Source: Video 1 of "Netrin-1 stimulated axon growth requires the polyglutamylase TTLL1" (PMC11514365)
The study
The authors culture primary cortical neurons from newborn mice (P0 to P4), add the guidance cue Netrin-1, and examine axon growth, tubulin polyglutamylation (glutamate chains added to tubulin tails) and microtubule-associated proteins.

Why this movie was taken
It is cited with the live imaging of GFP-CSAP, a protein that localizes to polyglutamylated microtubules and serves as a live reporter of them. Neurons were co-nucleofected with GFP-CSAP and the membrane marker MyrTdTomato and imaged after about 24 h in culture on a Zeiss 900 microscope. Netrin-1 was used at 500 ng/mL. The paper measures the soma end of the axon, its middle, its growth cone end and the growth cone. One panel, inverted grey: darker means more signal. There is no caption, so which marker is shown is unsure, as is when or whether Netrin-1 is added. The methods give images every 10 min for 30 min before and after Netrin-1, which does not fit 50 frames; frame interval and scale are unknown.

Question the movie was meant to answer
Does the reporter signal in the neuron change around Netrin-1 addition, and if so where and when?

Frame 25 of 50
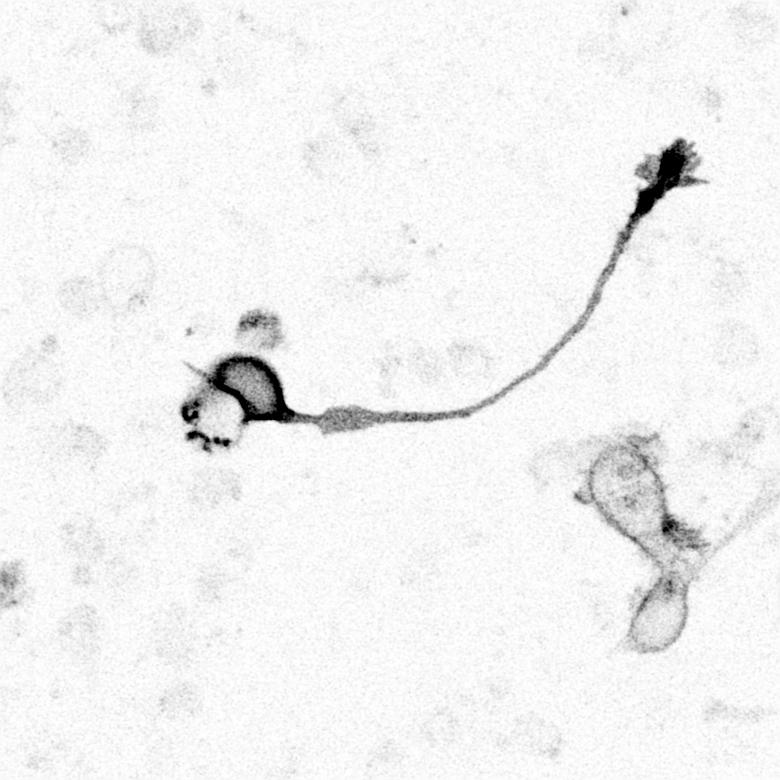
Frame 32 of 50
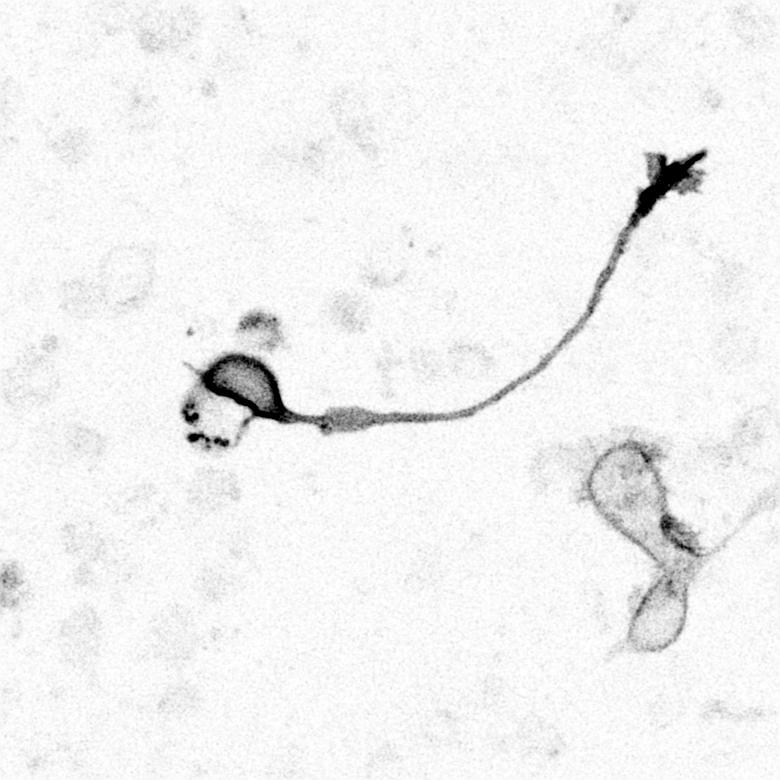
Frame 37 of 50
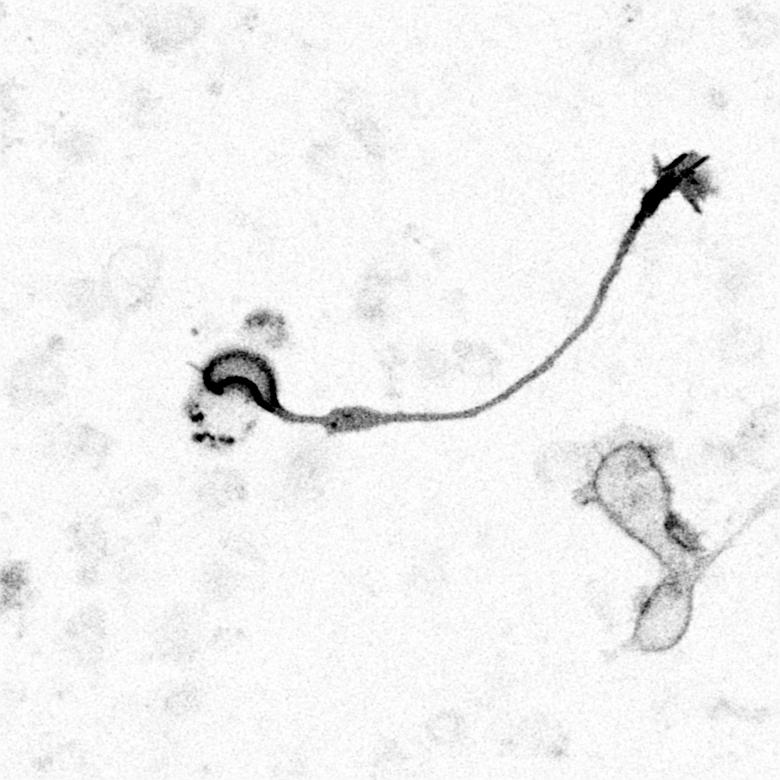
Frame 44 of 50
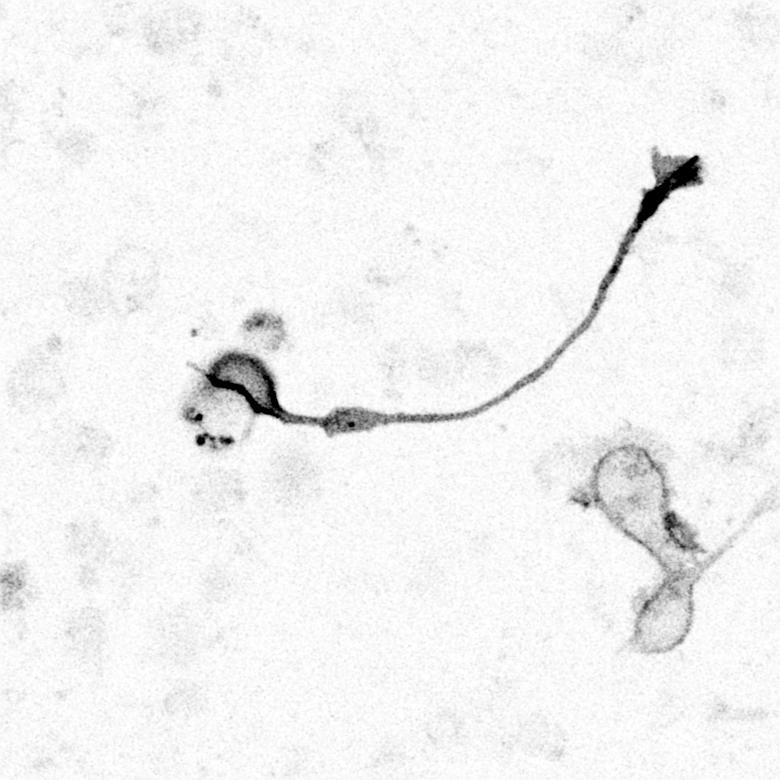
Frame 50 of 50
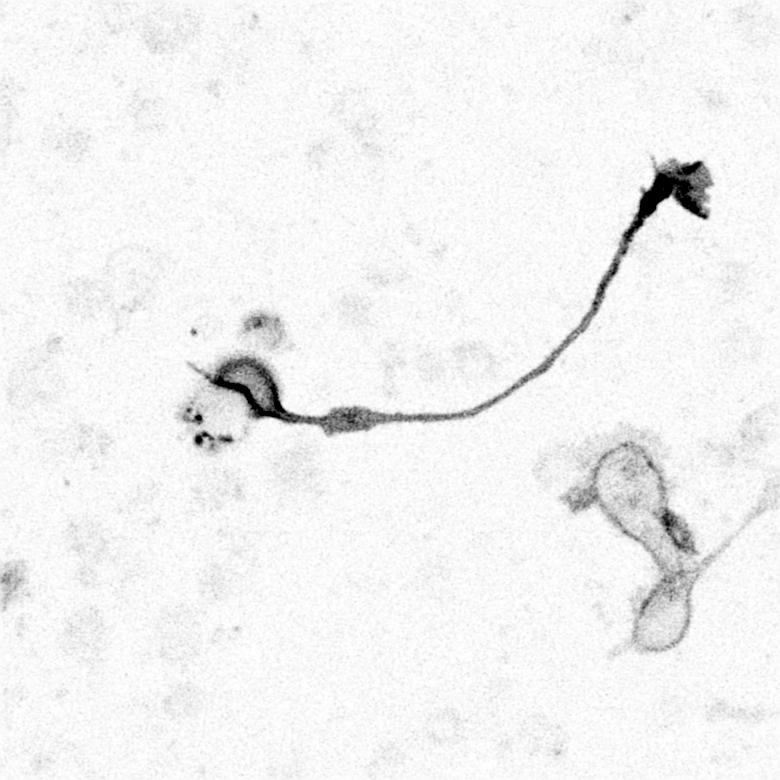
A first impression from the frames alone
Axonal signal climbs toward the tip without widening or outgrowth and with no visible cue addition. Seen: the middle and distal shaft become denser and patchier from about frame 28. The change is strongest next to the growth cone and then spreads back along the middle. The proximal stretch stays level, the shaft does not thicken and the neighbouring cells do not brighten to match. No field-wide jump marks a medium change. Known: membrane cargo delivery, or reporter binding to modified microtubules, can each raise shaft signal. Inference: material accumulates behind a stalled cone, or a local microtubule state builds from the tip backward. If this is the baseline recording, the drift would confound a before-and-after Netrin-1 comparison. Marker identity and focus remain unresolved.

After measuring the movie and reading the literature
Axon brightens before the apparent Netrin-1 addition
In one neuron, the one the paper shows as its before-and-after example, over half of the signal rise near the axon tip already happens in a movie that appears to precede Netrin-1, but with one neuron, one focal plane and one colour the cause is untested.

This is one neuron in one movie, with one focal plane and one colour. No vehicle, z-stack or second channel is available, so the cause is untested.

What is seen is fairly firm. In the first movie the last eighth of the axon shaft brightens by 64% and the middle by 49%, while two of two neighbouring cells end 10-17% lower. Twelve of sixteen shaft bins rise by more than 20%. A check without tracing agrees. The shaft does not widen and the tip barely moves.

The first reader's details need correcting. The middle begins before the tip. The stretch past the swelling is not level: its first part dims, its second brightens and then fades. Near frames 26-30 all sixteen bins step up together, and both neighbours rise slightly, so part of the change looks like imaging. After that the distal bins keep climbing while bins near the swelling fall. A uniform focus or lamp change does not easily give that, but an axon tilting through the focal plane could.

The proposed tip-backward spread is weakly supported. In the middle the pattern moves toward the tip. Near the tip there is no direction at short lag and a somaward one at long lag. Redistribution of material fits best, at about even odds.

The useful point is the baseline. Figure 1F uses this neuron: by eye, Before matches the start of Video 1 and After the start of Video 2. If Video 1 is the baseline, which I infer, 60-77% of the distal rise between those endpoints was present by its end, in four of four averaging windows. For the middle the range is 38-63% and for the shaft 45-66%, so "most" cannot be claimed there. The step between videos is itself suspect: a static remnant loses about 74% and neighbours about 33%.

This does not overturn the paper. Its plots pool 23 neurons, and group averages in Figure S2 fall before Netrin-1. It means that this image pair is weak evidence of a Netrin-1 effect.

Cue-free fluctuations moving along young neurites are known; the nearest paper I opened reports tipward actin waves without net outgrowth (also). Here there is no flaring, and bright filopodia show that the label is not purely microtubule-bound.

To decide, record both channels as z-stacks in many neurons, with vehicle-only wells, and plot the GFP-CSAP to MyrTdTomato ratio through a long baseline.

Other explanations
1. Focus drift explains most of the rise (about 25%). For: shared step at frames 26-30; soma dims and distal width shrinks; remnant changes; between videos the remnant loses about 74% and neighbours about 33% while the shaft brightens, so the plane probably changed there. Against: neighbour sharpness flat (0.0696 to 0.0693), middle width unchanged, opposite trends along one shaft after frame 30.
2. Tip-backward microtubule or polyglutamylation change (about 12%). For: largest sustained gain is distal; distal pattern favours somaward at lag 10; Fig. 1F says GFP-CSAP. Against: the middle starts no later than the tip and its pattern moves tipward; signal fills filopodia and veils, so it is not purely microtubule-bound.
3. Netrin-1 added inside Video 1 near frame 25 (about 10%). For: the step there. Against: no registration or background jump; Video 2, not Video 1, matches After.
4. Display rescaling or splicing within Video 1 (under 3%): background and frame differences steady, bins diverge.
Marker identity is a separate doubt: MyrTdTomato cannot be excluded, although Fig. 1F labels GFP-CSAP.

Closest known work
Nearest: PMC5741660 (opened, passages): actin waves move tipward at 2-3 um/min, are seen with a membrane dye, and give no net outgrowth. Same: cue-free tipward movement without outgrowth. Differs: flared, growth-cone-like structures; no flaring here, and no speed can be given.
PMC4805541 (opened, passages): actin waves with more microtubule polymerisation, also seen with a membrane marker. Differs: neurite widening, before axon formation.
PMC9635824 (opened, passages): microtubule density cycles in neurites, fewer in axons. Differs: marker and method.
PMC11514365 (opened): same neuron; shows the endpoints as a Netrin-1 effect.
PMC4642972 (opened, passages): GFP-CSAP in dividing and interphase cell lines, no neuron data found there.
PMC12198417, PMC11695996 (not opened, search listings).
LEFT AS NEW: only the measurement that this example neuron's labelled shaft rises before the apparent Netrin-1 addition.

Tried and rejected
First trace left the axon; its numbers are not used. Phase correlation between movies served only as a rough offset, supported by shared landmarks. Growth cone and soma totals are clipped, so conservation of signal between compartments could not be tested. My earlier wording that most of the whole-shaft rise precedes Video 2 depended on the averaging window and is withdrawn. A general tipward movement was tested and holds only in the middle in Video 1; Video 2 favours somaward over its first half. Literature searches found no CSAP baseline rise in neurons.

